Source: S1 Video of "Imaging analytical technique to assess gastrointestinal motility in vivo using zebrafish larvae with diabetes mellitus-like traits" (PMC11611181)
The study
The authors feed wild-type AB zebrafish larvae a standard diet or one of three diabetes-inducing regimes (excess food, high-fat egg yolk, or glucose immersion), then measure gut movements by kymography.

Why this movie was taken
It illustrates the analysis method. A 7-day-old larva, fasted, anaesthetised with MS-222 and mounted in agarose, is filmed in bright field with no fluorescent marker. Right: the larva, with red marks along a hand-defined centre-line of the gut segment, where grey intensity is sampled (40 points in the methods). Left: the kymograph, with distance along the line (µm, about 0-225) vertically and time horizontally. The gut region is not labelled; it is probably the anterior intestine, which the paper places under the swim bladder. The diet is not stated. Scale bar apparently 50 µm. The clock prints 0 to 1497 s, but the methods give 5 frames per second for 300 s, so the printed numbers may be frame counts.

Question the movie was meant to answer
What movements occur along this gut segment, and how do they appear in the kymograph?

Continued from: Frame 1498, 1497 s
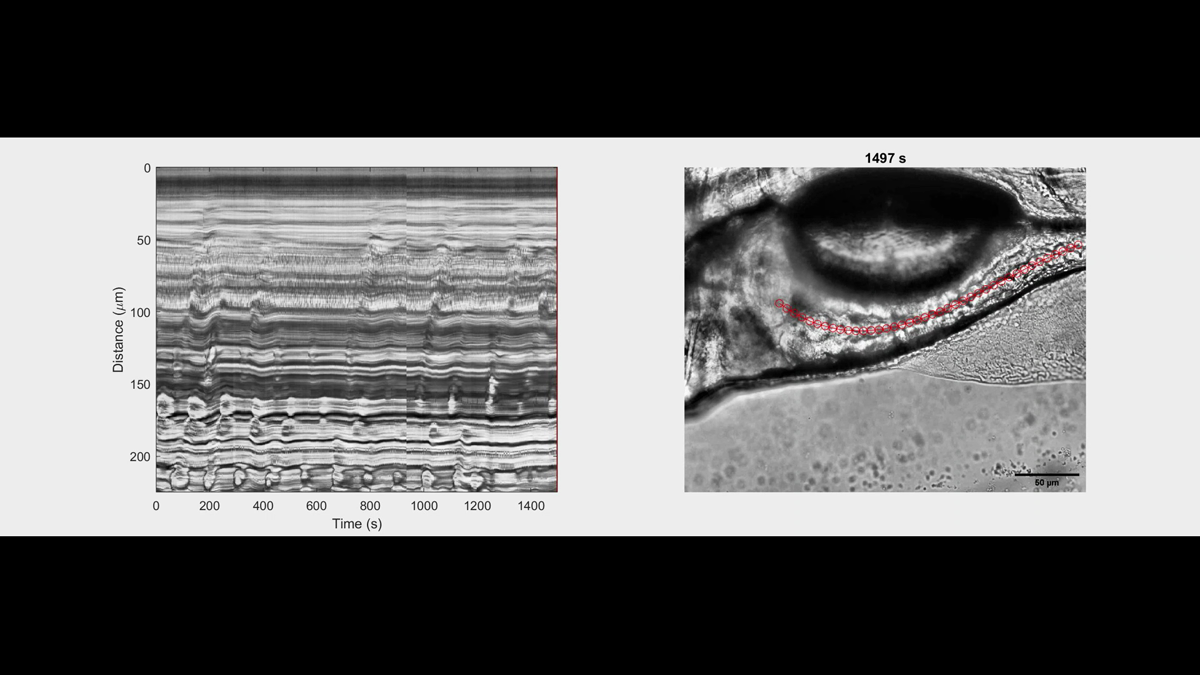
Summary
The larval gut is an epithelial tube wrapped in smooth muscle, which from other work is coordinated by enteric neurons and probably paced by interstitial cells of Cajal. Here, probably in anterior intestine, shallow rings of narrowing ran repeatedly headward. The tailward end (beyond 200 µm) started ten clear contractions between clock 54 and 1110, about every 117 units (23 s if the clock counts frames); eleven passed the middle (135 µm) between 66 and 1380, about every 131 units (26 s). They travelled at about 0.7-0.95 µm per unit (3.5-5 µm/s). Seven pinched the wall clearly at 85-95 µm, near 130, 240, 370, 760, 1035, 1310 and 1435; five of these went on past 65 µm. Two, near 444 and 576, stopped at the middle, and two, near 905 and 1175, were weak. Strong waves came with a tailward slide of the wall, largest near 115-160 and 355-390, followed by recoil headward. After about 1200 the tailward end could no longer be followed. Pacing with variable recruitment of circular muscle is probable, but was not directly seen.

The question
The movie answers this well for movement. The main pattern is a slow headward wave of narrowing. In the kymograph, still tissue gives level bands; narrowing gives bulges that open and close (160-175 µm and beyond 200 µm); propagation gives slanted tracks, later at smaller distances (187 to 170 µm near 105-125; 140 to 48 µm near 714-816; 105 to 50 µm near 1020-1090). Axial slides bend many bands together (tailward near 120-160, back by 230). In the larva, the two sides converge by a few micrometres, for example from about 12 to 6 µm apart near clock 150. The break at 936 is a jump of the whole scene by about 1.2 µm, not a gut movement. Fine striping at 60-95 µm has no established source. Muscle force, transport of contents and the time unit remain uncertain, although counting frames gives a rate closer to published ones (PMC8821699).

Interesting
1. All the waves traced ran headward, although the larva was fasted. Headward waves in the anterior intestine may mix food in a fish without a stomach (PMC7859111). Confidence is high in the direction, low in the function. Tracked luminal beads in fed and fasted larvae would show whether contents move or only mix.

2. The tailward end repeated faster than the middle, and the delay between them grew from about 55 units early on to over 100. Two coupled pacemaker regions slipping in phase, or slowing conduction, could explain this. Confidence is moderate in the timing, low in the cause, because individual waves are hard to link across 150-200 µm late in the recording. Calcium imaging of muscle, and of Cajal cells, along the whole gut would separate these.

3. Waves reached different distances while the beat in the middle stayed regular. Shortening may fall below a visible level, or neurons may gate recruitment. Confidence is moderate that reach varies, low in the cause. Recording at several MS-222 doses, with and without neural block, would test this.

